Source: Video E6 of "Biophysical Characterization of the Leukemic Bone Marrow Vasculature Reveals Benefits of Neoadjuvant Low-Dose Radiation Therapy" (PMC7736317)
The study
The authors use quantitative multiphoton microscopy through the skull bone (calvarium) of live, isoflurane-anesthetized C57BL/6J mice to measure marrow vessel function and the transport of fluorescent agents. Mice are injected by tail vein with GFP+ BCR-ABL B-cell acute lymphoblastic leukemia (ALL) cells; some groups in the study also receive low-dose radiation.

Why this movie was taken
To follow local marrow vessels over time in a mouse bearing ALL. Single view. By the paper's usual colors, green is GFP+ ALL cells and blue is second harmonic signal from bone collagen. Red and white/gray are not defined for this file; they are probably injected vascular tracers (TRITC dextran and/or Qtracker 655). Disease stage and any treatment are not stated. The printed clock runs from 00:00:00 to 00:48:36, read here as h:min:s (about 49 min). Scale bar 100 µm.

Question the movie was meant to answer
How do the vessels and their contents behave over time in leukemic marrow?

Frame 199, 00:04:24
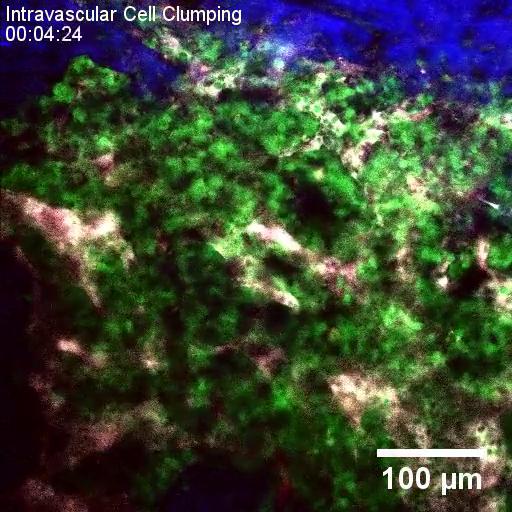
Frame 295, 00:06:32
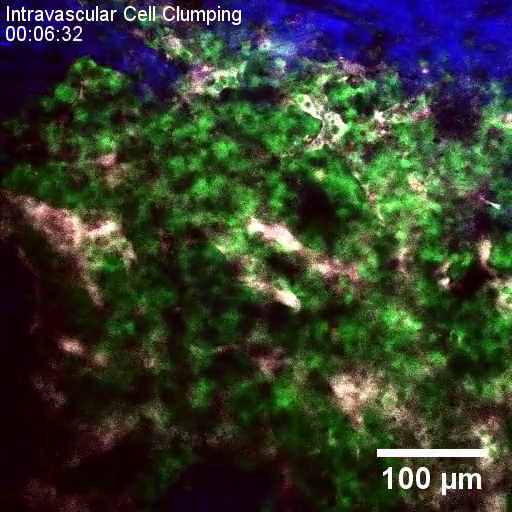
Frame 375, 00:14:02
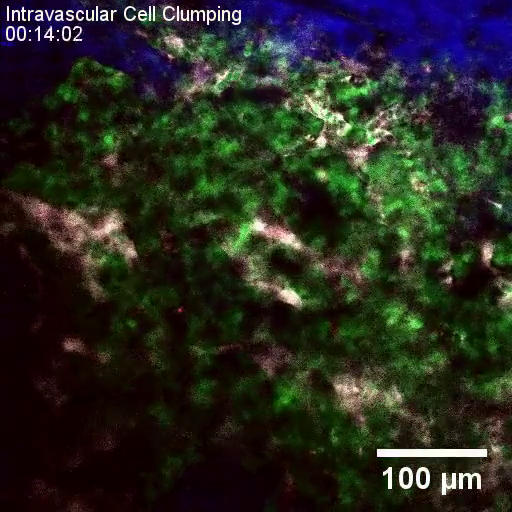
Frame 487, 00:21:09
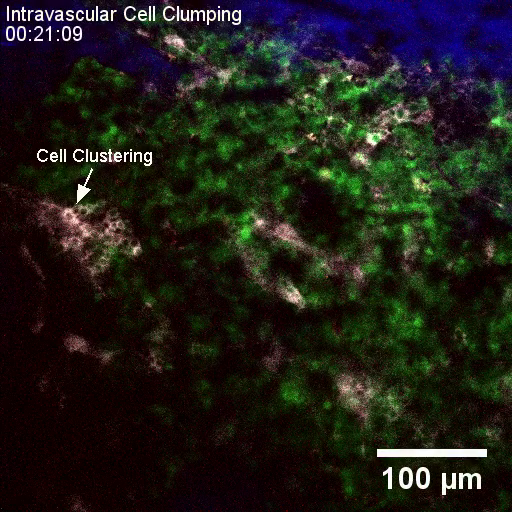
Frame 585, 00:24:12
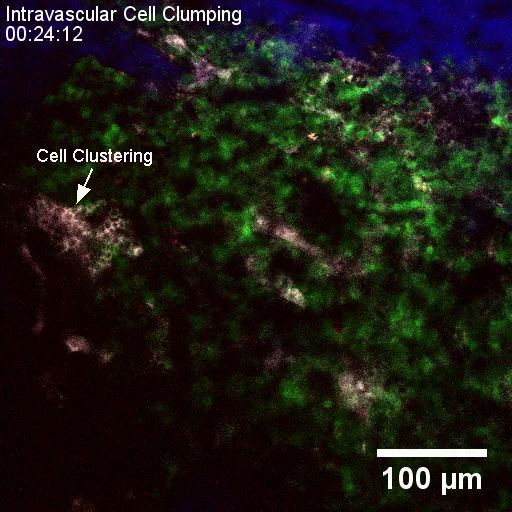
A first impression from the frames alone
Branches of one vessel trade plasma and cells, as if obstruction switches the path of flow. Seen: at 6:36-7:32 the junction is tracer-rich while the deeper branch is almost empty. At 9:58 the deeper segment is filled and the upper branch is studded with cells. At 21:09 the upper branch has little tracer while the neighbouring branch is bright around GFP-positive bodies. By 23:11 the neighbouring branch has thinned and tracer outlines cells in the upper branch again. Inference: cell plugs form and release, diverting plasma between branches, in a pattern similar to unstable partitioning at bifurcations. A formal anticorrelation has not been measured, and a small tilt or depth change could favour one branch over another.

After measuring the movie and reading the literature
Leukemic marrow vessel segments reversibly empty and refill
In one leukemic mouse, a stretch of a branching bone-marrow vessel lost and regained its dye-filled plasma within a minute or two while nearby tissue stayed in focus, but only one of ten pairs of branches showed any sign of taking turns, and the paper already describes these vessels as opening, closing and clogging with cells.

Leukemia-packed marrow surrounds and fills its small vessels with slow cells. The question was whether the branches of one vessel take turns carrying plasma as clumps block and release. The tests that would settle the cause, flow speed and direction per branch and a wall marker, cannot be run on this movie. The test that could be run, negative correlation between branches, succeeded in only 1 of 10 pairs.

The changes themselves are real in this single vessel. With repeated frames removed and drift corrected, tracer in the deeper segment fell from 125 to 58 between 6:00 and 6:40, mostly in one 4-second step, and rose from 60 to 108 between 7:40 and 7:52 (frames). Texture of the packed cells around it stayed at 0.97-0.98 across both transitions, without the out-and-back change a tilt would give. At 21:09 the upper branch was at 0.39 of a distant vessel and the neighbour at 0.89, though by then the surrounding texture had drifted and focus is less secure.

The largest reversible dip was 0.54 of mean, against 0.15, 0.20 and 0.21 in the healthy, irradiated and 8% leukemia movies (0 of 3). Each is one animal with its own display scaling, and over a longer window the 8% leukemia movie had one comparably abrupt patch change.

Turn-taking is weak. Upper and deeper segments were anticorrelated from 3:50 to 7:56 (r=-0.48, p=0.001), robust to moved regions and background removal. But it is not significant without high-pass filtering, is borderline after correction for all correlations tested, and becomes positive later (+0.76 over 7:56-48:36). Upper and neighbour are unrelated. In the largest event the deeper segment lost 37 units while the upper gained 5. The neighbour also partly tracks nearby tissue signal. Independent cell trains or local narrowing explain this at least as well as rerouting; lumen dye cannot separate collapse from packing.

The paper already reports the core phenomenon: vessels opened and closed intermittently in some leukemic mice, citing this video, and not in controls; the legend adds cellular clumping. Fig. E6's image was not supplied; its legend was read. AML cell clusters compromising marrow vessel flow are also published (PMC5766835). My searches found no report of branch exchange in leukemic marrow. What is left is one anticorrelated pair over four minutes, worth line scans in more vessels and mice, but not a finding yet.

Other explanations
1. Cell trains or clumps passing through segments independently, no rerouting: about 45%. For: cell shadows, almost no upper gain at 6:20, 9 of 10 pairs without fast anticorrelation. Against: the upper-deeper pair at 4 s.
2. Wall collapse and reopening (authors' reading): about 30%. For: emptying and refilling in seconds, late rise of three branches together. Against: no wall marker, so packing looks the same.
3. Obstruction-driven rerouting or unstable partitioning: about 12%. For: upper-deeper r near -0.5, refill with upper loss at 7:44, upper loss with neighbour gain at 21:09. Against: sign reverses later; not shared by other pairs.
4. Focus, tilt or background: about 5% for 6:20-7:52; perhaps 25% contribution after 17 min. For: neighbour tracks tissue below it in raw signal (r=0.93, p<0.001) and tissue above it at 61 s (detrended 0.44, p=0.046); deeper tracks tissue below at 61 s (0.36, p=0.04); upper tracks tissue above at 4 s (0.44, p=0.001), falling to 0.17 with a region moved off the adjacent spur. Against: steady texture.
5. Display or annotation: does not make the key events. The arrow overlaps the upper branch about 1:24-2:52, so that baseline (r=-0.33) is unusable; brightest vessels partly saturate.

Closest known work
Nearest: PMC7736317 (opened, source) - same movie, opening/closing and clumping reported; left over: timing per branch and the one anticorrelated pair. 
PMC5766835 (opened in part) - AML cell clusters adhering inside vessels compromised blood flow (its Movie S7, not seen); same class of obstruction, different leukemia, no exchange between branches in the passages read. 
PMC5735140 (opened in part) - femoral marrow imaging and structural plasticity; flow passages concern implant effects. 
Listed only, not opened: PMC5598545 (abnormal AML marrow vessels), PMC7156750 (marrow vessel contractility), PMC6750893 (red cells balance flow at bifurcations), PMC2033822 (intermittent flow and stasis in tumour venules), PMC12340613 (transient brain capillary stalls).

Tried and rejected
Anticorrelation across all pairs and in the 61 s period: not supported. Lag search, upper-deeper: -0.51 at 0 s, -0.37 at +4 s; no resolved travel delay. Focus/tilt for 6:20-7:52: rejected by texture. First patch comparison included the arrow and saturated patches; replaced by an arrow-free, unsaturated one. There, patch pairs below -0.4 were as common in the irradiated movie (0.7%, minimum -0.51) as here (0.44%, minimum -0.52), so anticorrelated patches are not specific to leukemia. Repeated frames removed before statistics. Not possible here: line-scan velocity, depth stack, wall marker, replicate ALL movies.

